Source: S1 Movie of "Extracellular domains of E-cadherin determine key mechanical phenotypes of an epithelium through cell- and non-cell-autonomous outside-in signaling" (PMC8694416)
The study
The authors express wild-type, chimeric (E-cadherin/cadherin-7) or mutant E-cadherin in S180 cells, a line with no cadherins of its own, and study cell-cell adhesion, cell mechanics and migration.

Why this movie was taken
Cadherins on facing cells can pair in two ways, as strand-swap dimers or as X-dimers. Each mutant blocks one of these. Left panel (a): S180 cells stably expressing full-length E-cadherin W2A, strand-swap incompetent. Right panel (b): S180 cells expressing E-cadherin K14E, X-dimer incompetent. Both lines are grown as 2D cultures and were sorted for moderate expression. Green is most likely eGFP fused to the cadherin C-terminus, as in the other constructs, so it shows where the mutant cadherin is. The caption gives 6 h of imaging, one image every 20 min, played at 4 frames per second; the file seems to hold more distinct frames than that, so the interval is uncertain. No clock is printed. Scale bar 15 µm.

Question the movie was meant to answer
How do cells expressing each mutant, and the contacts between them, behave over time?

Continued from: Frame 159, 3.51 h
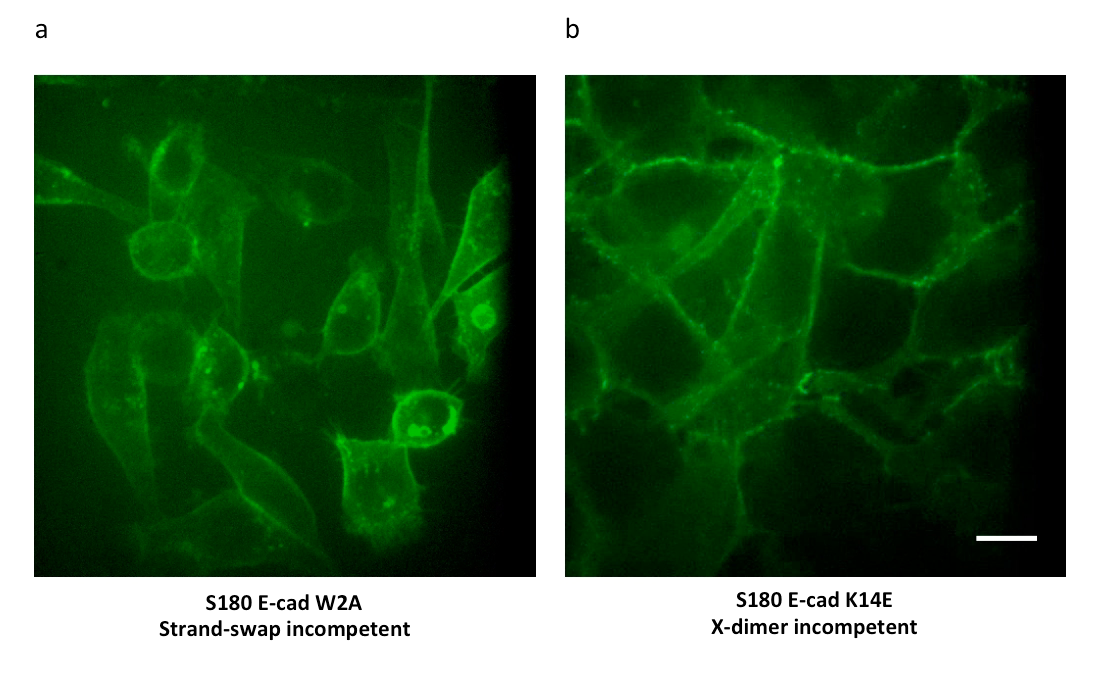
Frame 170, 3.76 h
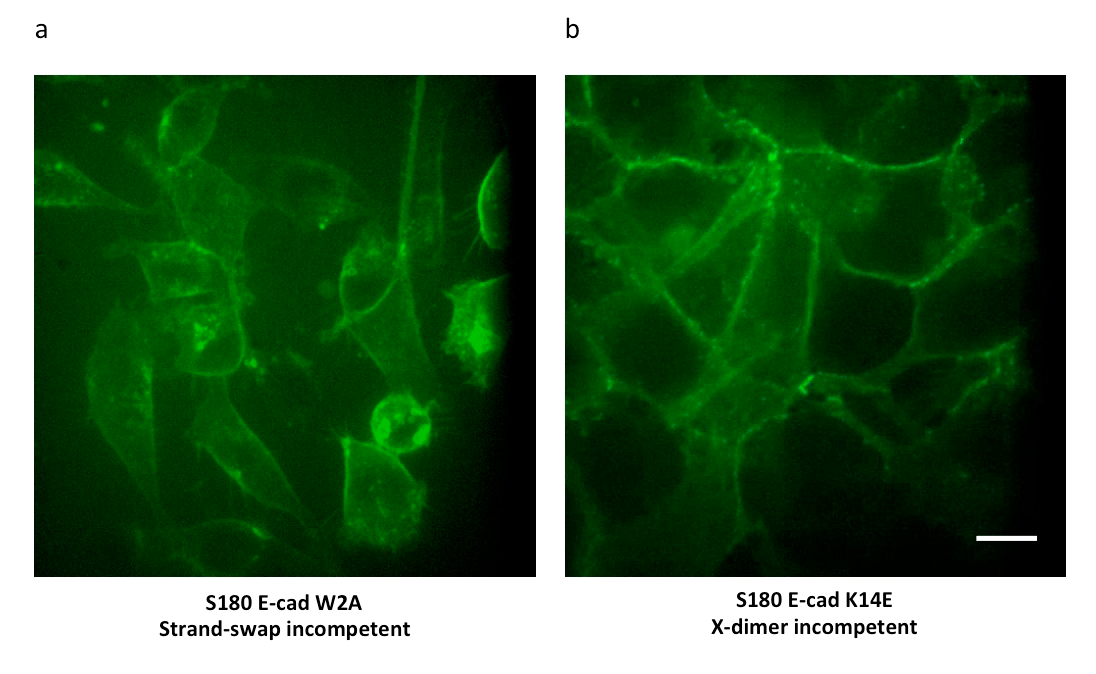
The W2A cells exchange neighbours again, all in one image step at the end of the interval. The rounded cell beside the left probable daughter spreads into an angular shape, and the two now lie edge to edge. A dark slit rather than a cadherin line separates them over part of their border, so spreading can bring membranes together without X-dimers gathering much cadherin there. The right probable daughter presses onto the spindle cell. Its curved rim is about as bright there as on its free side, which suggests overlap more than cadherin enrichment.

At the field edge, the bright cell has withdrawn its pointed tail from the spindle, becoming a smooth crescent with fine retraction fibres. The newcomer rounds into a compact sphere about 15 µm across, probably by cortical contraction and loosened substrate adhesion, and its contact with the strongly expressing cell narrows. Early mitosis is possible, but nothing here shows it.

K14E cells stay joined while the elongated cell's outline changes. The oblique cadherin line across its upper end is now distinct, and the old upper stretch of its side border is gone. Its neighbours have therefore shifted along their contact without separating, although sheets of cell resolving from an overlap could look the same.

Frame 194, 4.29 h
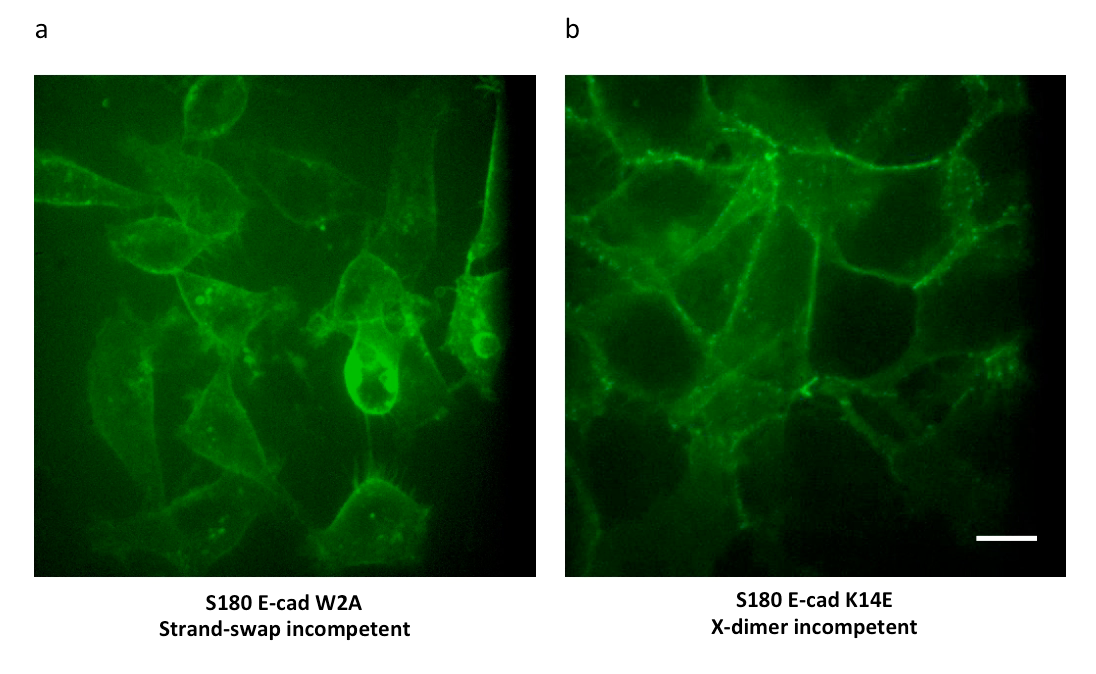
The W2A newcomer swaps partners, and its old contact fails without building a cadherin border. First it loses its spherical shape and pushes a ruffled end toward the cells above while still touching the strongly expressing cell. It then reaches onto the right probable daughter and spindle cell as a teardrop. Only a thin tether now joins it to its former neighbour, whose facing edge bristles with fine fibres. Any X-dimers there probably held at a few points while the cell bodies pulled apart. This renewed polarity argues against my suggestion of early mitosis. Signal at the new contact could be overlapping membrane.

The left probable daughter and its neighbour, lately edge to edge, also draw apart until they meet mainly at a corner. The upper spindle's long, bright process withdraws, and the crescent cell elongates down to the spiky edge cell, making another contact.

K14E cells keep their partners and cadherin-lined borders through small shifts, again fitting slowly releasing strand-swapped bonds.

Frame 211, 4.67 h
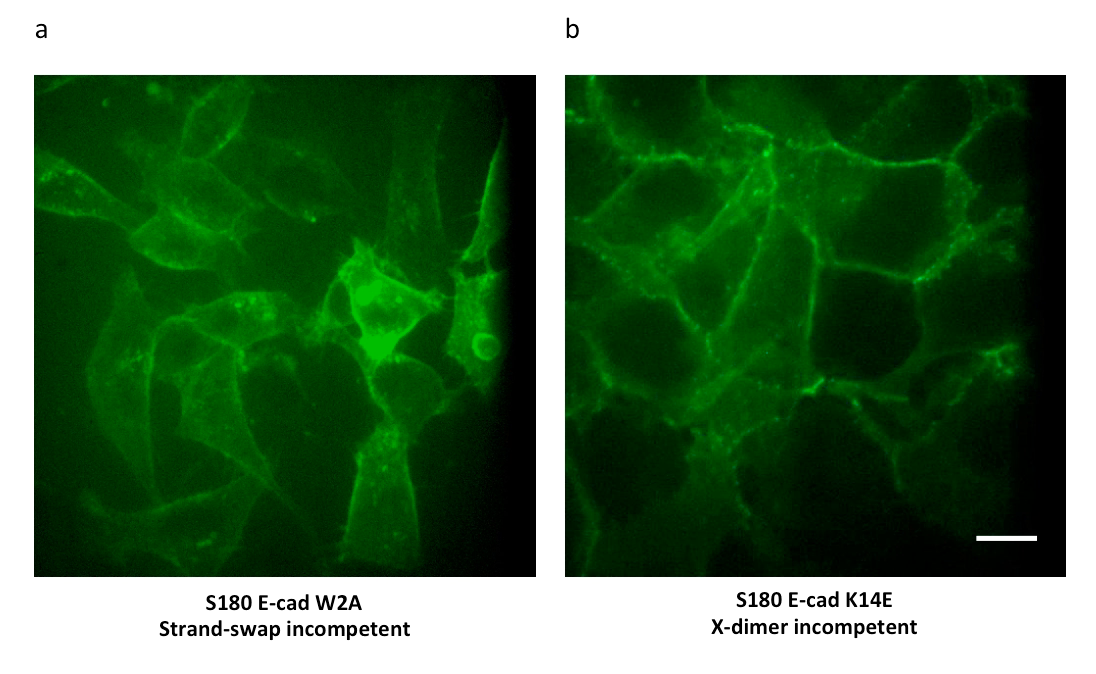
The W2A cells exchange contacts again in one jump, so some neighbours part while others meet. The left probable daughter and its former partner lose their last corner contact, and a clear gap opens. The daughter stretches sideways and settles against the tapered lower-cluster cell. A thin line and small bright spot mark that new border, which could be modest X-dimer accumulation or overlapping membrane.

The newcomer spreads from a teardrop into a spiky, angular shape over the cells it had reached, and its pointed corner extends toward the edge cell. Its brightest areas are probably thick or folded membrane. The strongly expressing cell sends a broad, speckled front upward, meeting a rounded cell below the newcomer. The tether may have guided or pulled it there, so a failing contact need not end in lasting separation.

K14E cells also rearrange one junction. The curved border between two dark cells, which ended short of the elongated cell, now reaches its side, so three cells meet at a cadherin-lined corner. No gap opens anywhere along these borders. Strand-swapped contacts thus seem able to lengthen while holding, though a focus change could sharpen a contact already present.

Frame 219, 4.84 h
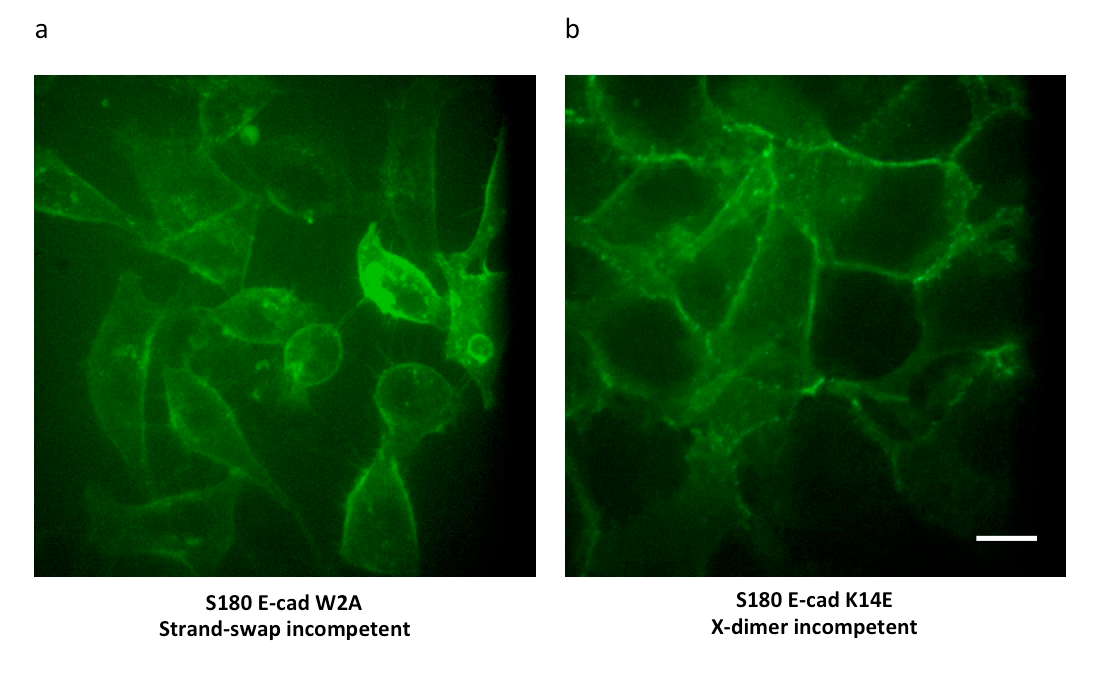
The W2A cells break several contacts at once, including the one that looked most like accumulated cadherin. The left probable daughter separates from the tapered lower-cluster cell. Their thin line and bright spot are gone, so that border was overlap or X-dimer bonding too weak to resist retraction.

The newcomer contracts from an angular shape to a lens and leaves the rounded cell below it, whose fine fibres now cross the gap. Its other end meets the edge cell, without a distinct cadherin line. A thin tether links it to a smooth round cell, probably the right probable daughter it had overlapped, now pulled free and lying against the left one. The tether suggests adhesion held at a point while cortical tension drew the bodies apart. Above, two cells spread into angular shapes with a line between them, either a new border or overlapping edges.

The K14E cells look identical because their panel does not advance here, so this interval adds no evidence about their stability.

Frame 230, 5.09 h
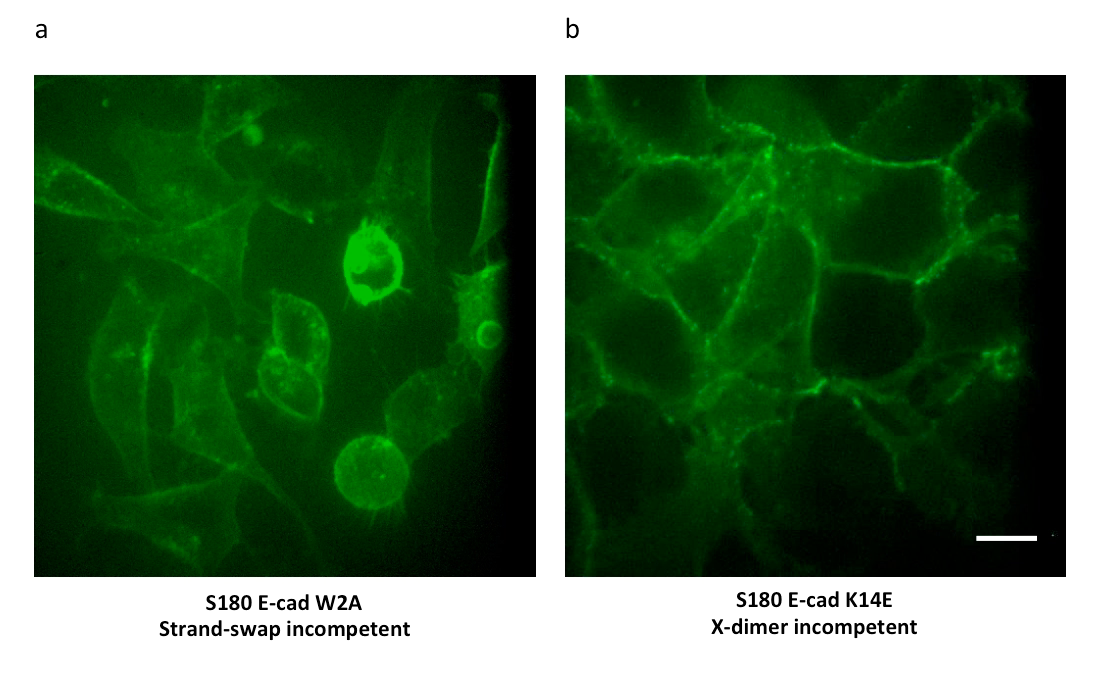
Three W2A cells lose their spread shape or let go of neighbours in a single jump, again showing that X-dimers alone do not fix cells in place. The newcomer rounds into a compact oval bristling with retraction fibres; its tether and its contact with the edge cell are gone. The cell below the gap, probably the strongly expressing one, becomes a smooth sphere about 18.6 µm across, fringed with fibres. Cortical tension and released substrate adhesions would explain this, and mitotic entry is plausible, since the cell that divided earlier rounded to the same size. It still touches its neighbour, which spreads toward the edge cell, so rounding does not by itself end contact.

The left probable daughter and the round cell, probably its sister, now lie end to end, with a line and bright spot between them; this could be modest cadherin accumulation or two rims abutting. The crescent cell separates from the edge cell, apart from fine fibres, while the tapered lower-cluster cell broadens.

K14E borders shift slightly but all partners remain. Each panel advances by one image here: about 95% of the brightest K14E structures stay within 1 µm of their old place, against about 55% in W2A.

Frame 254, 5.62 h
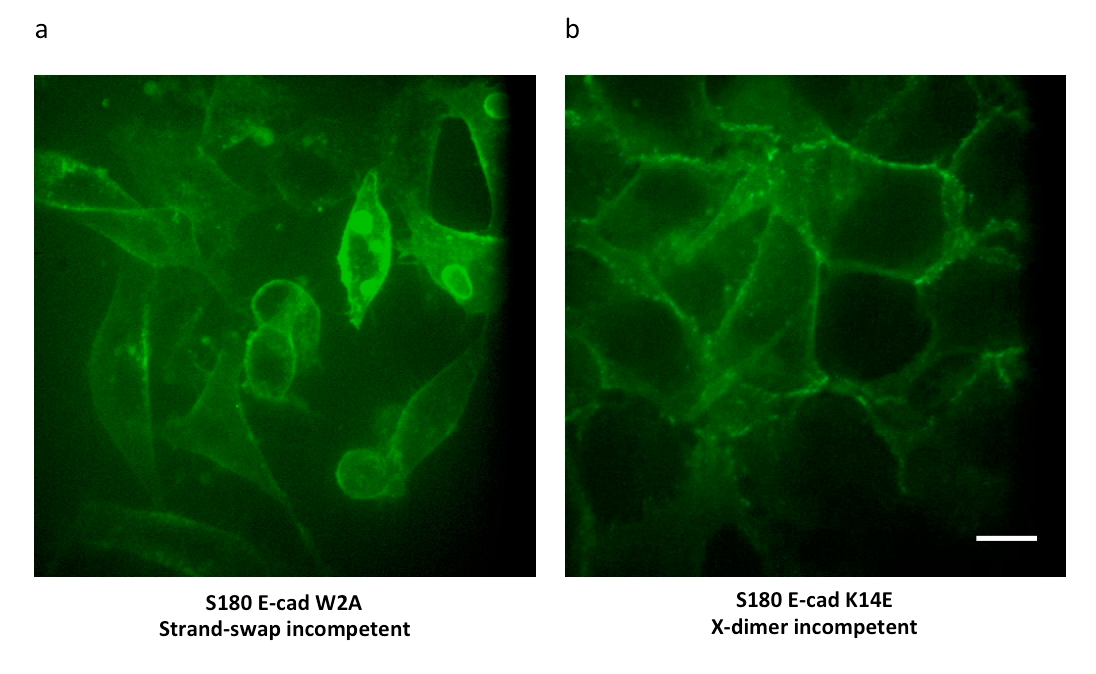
The W2A cells regain polarity and re-form contacts, then loosen some within the same interval. The rounded newcomer re-elongates undivided into a two-ended spindle, so its rounding was transient contraction, not completed mitosis. A speckled process from the edge cell reaches it, then draws back leaving fine fibres, as expected if X-dimers bind without accumulating. The edge cell and crescent cell rejoin around an open gap, and that contact is still present at the end.

The two probable daughters first lie side by side along a long, bright line, then round up and remain joined over a shorter, overlapping border. The line may be stacked membrane as much as cadherin. The spherical cell, still about 18.6 µm across midway, ends as a disc of about 13 µm beside a blurred lobe, with a bright patch between that lobe and the disc. It has probably divided with one daughter out of focus, although no clear furrow is visible and the lobe could be its neighbour's edge.

K14E cells keep their partners. One upper border remains broken into two stretches, so cadherin can be unevenly distributed without cells visibly separating there.

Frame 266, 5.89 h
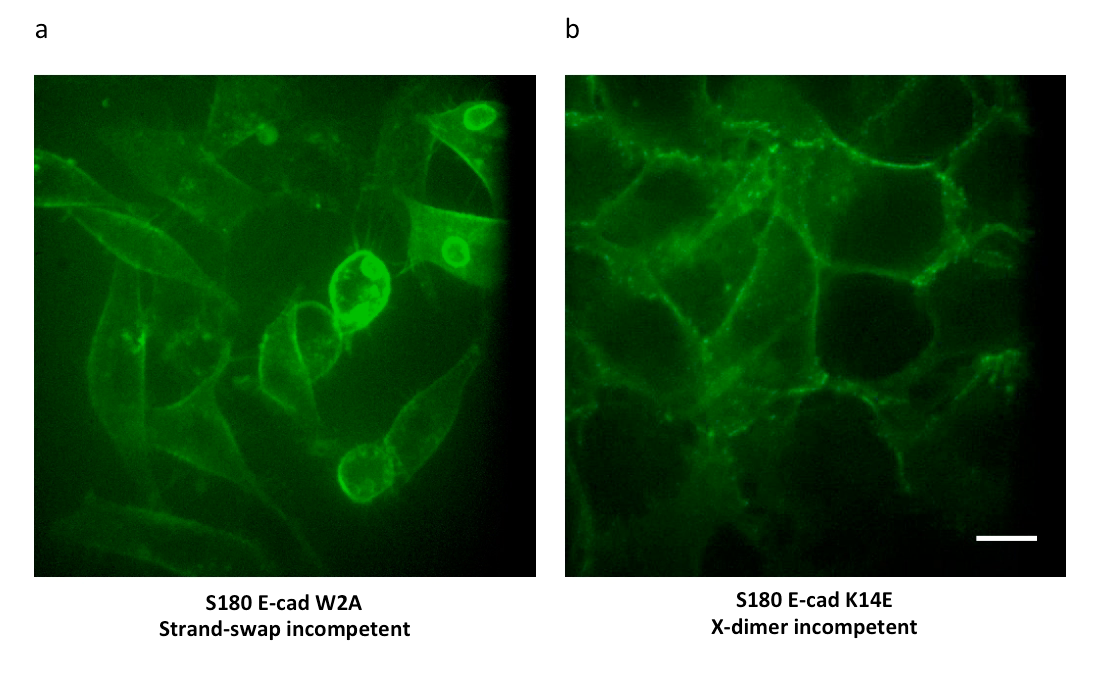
The W2A cells are still swapping neighbours at the end of the sequence, in another single jump. The newcomer rounds up again from a two-ended spindle and moves down against the probable daughter pair, leaving retraction fibres behind it. Its rear probably detached and actomyosin contraction drew the body forward. The bright new contact could be overlap with this strongly labelled cell rather than cadherin recruitment. The pair re-spreads side by side along a clear line, so this W2A contact survives repeated shape changes, through either modest X-dimer accumulation or stacked membrane. A thin strand now spans the gap from the pair to the lower cluster.

The disc-shaped cell regains a sharp rim but is still only about 14 µm across, less than half the volume of the sphere it came from. A sharp rim means focus lies near its widest plane, so the loss of size is probably real and favours division, although the second daughter is not visible. It keeps its neighbour, with puncta where they meet.

K14E cells retain their partners and cadherin-lined borders with only slight bending. Across the movie, strand-swap-competent contacts thus outlast most X-dimer-only ones, although crowding and the single field per mutant limit that inference.

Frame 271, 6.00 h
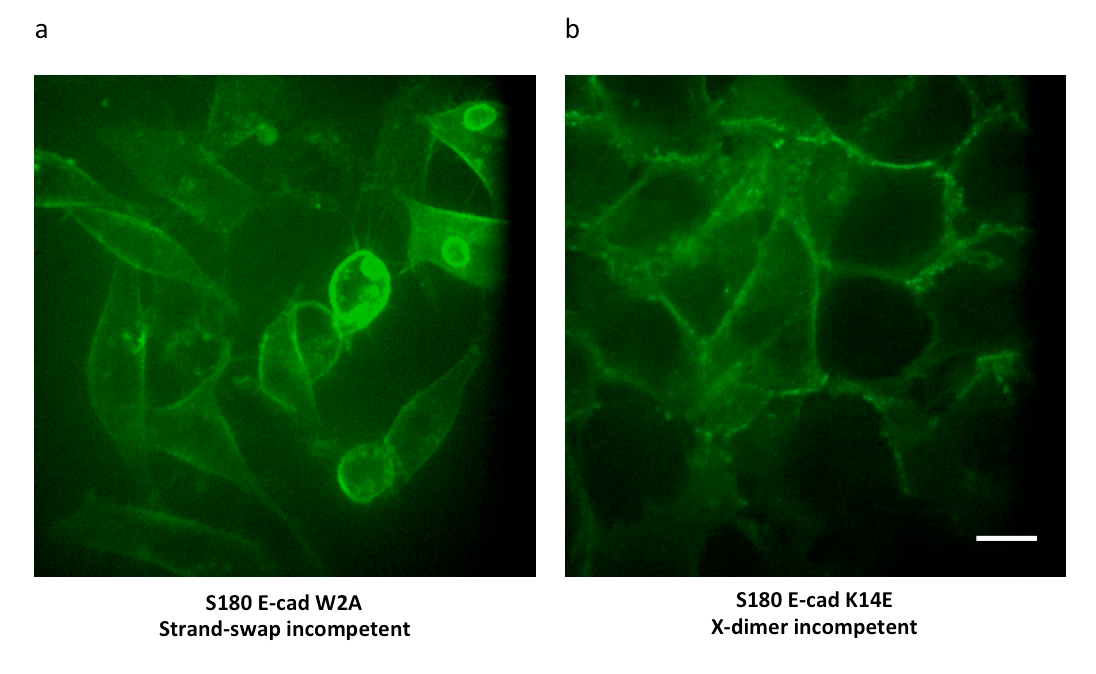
The K14E cells keep every neighbour I can follow in this step, while cadherin within their borders continues to shift slightly. The border between the two large dark cells beside the elongated cell turns from a fairly sharp line into a fainter, broader band, yet no gap opens and its ends stay anchored at the same cell corners. Cadherin may be dispersing or turning over there, or the contact may have tilted out of focus. The elongated cell's own borders remain continuous, and the neighbouring borders stay punctate. This fits strand-swapped bonds that keep cells together while clusters rearrange, although crowding could also hold them.

The W2A cells look identical to the previous frame, down to their retraction fibres. That panel does not advance here, so this apparent pause is not evidence that their contacts have stabilised. The overall contrast still stands: W2A cells can touch but mostly exchange partners, whereas K14E cells mostly keep theirs and remodel the borders between them.

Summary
S180 cells have no cadherins of their own, so adhesion depends on the introduced E-cadherin. From other work, X-dimers help facing cadherins reach the stable strand-swapped pairing, and catenins link them to actin.

W2A cells, limited to X-dimers, shifted between spindle, spread and rounded shapes and exchanged neighbours throughout. The strongly expressing cell touched the lower cluster at 0.82 h, withdrew, returned by 1.89 h and was free again by 2.69 h. One cell rounded to 18.5 µm, pinched at 1.09 h and left a ball of half the volume, so it very probably divided. Its probable daughters parted by 3.07 h, met again by 4.84 h and stayed together to 6.00 h. The strongly expressing cell shrank in the same way after 5.09 h and probably divided too. The newcomer joined that cell at 3.51 h, left it for others by 4.29 h and was rounding beside the daughter pair by 5.89 h. Cadherin stayed mostly spread over the surface, although a few lines lasted between cells and one weakly labelled cell beside the lower cluster hardly moved.

K14E cells, limited to strand-swapping, began side by side with cadherin-lined borders and mostly stayed joined to 6.00 h. From one image to the next, about 93% of their brightest structures stayed within 1 µm, against 57% in W2A. Neither population froze: W2A cells rearranged their contacts, whereas K14E cells mostly remodelled within them.

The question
The movie answers this partly. W2A cells touch readily, but most contacts are brief and gather little cadherin (compare 1.36, 3.51, 4.84 and 6.00 h); K14E cells keep cadherin-rich contacts and move little relative to one another in the same frames. This suggests that strand-swapping is needed for most durable contacts. In the study's dispase movie, a lifted K14E sheet narrows and aligns but stays in one piece, which agrees. In N-cadherin, the matching W2A mutant had no new junctions at 1 h and its new junctions were short-lived, while the X-dimer mutant assembled junctions late [PMC3847041].

It does not show how K14E contacts first formed, since they existed at 0.00 h, so slow assembly is untested here. One field per mutant, different crowding and no matched wild-type or cadherin-free cells prevent a firm assignment of cause. Both panels hold 24 images at the same even pace, so their steps can be compared; at the caption's 20 min they would span 7.7 h, so absolute speeds are uncertain.

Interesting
1. W2A cells at the field edge contain large cadherin-positive rings or ovals (3.51, 4.84 and 6.00 h). These may be vacuoles, macropinosomes or engulfed cell material. I am confident they exist, but unsure what they are. Z-stacks with labelled dextran, LAMP1 and a nuclear dye would distinguish these.

2. K14E borders become more polygonal. The upper part of the elongated cell's side border fades, and an oblique line across its upper end replaces it by about 3.6 h; the curved border beside it, apart at 1.36 h, reaches its side by 4.67 h and makes a three-way corner. Junctional tension could drive this, so strand-swapped contacts can remodel without opening. Good confidence in the change, moderate in the reading, since resolving overlap or focus could contribute. Test with z-stacks, myosin imaging and laser ablation.

3. W2A rounding has two outcomes. The two cells that became smooth 18.6 µm spheres ended at half the volume, whereas the newcomer, only 15–16 µm and bristling, re-elongated undivided (5.09–5.62 h). Weak anchorage may permit repeated contraction. Good confidence in the reversal, low in the cause. Compare parental and wild-type cells using a histone marker and myosin inhibition.

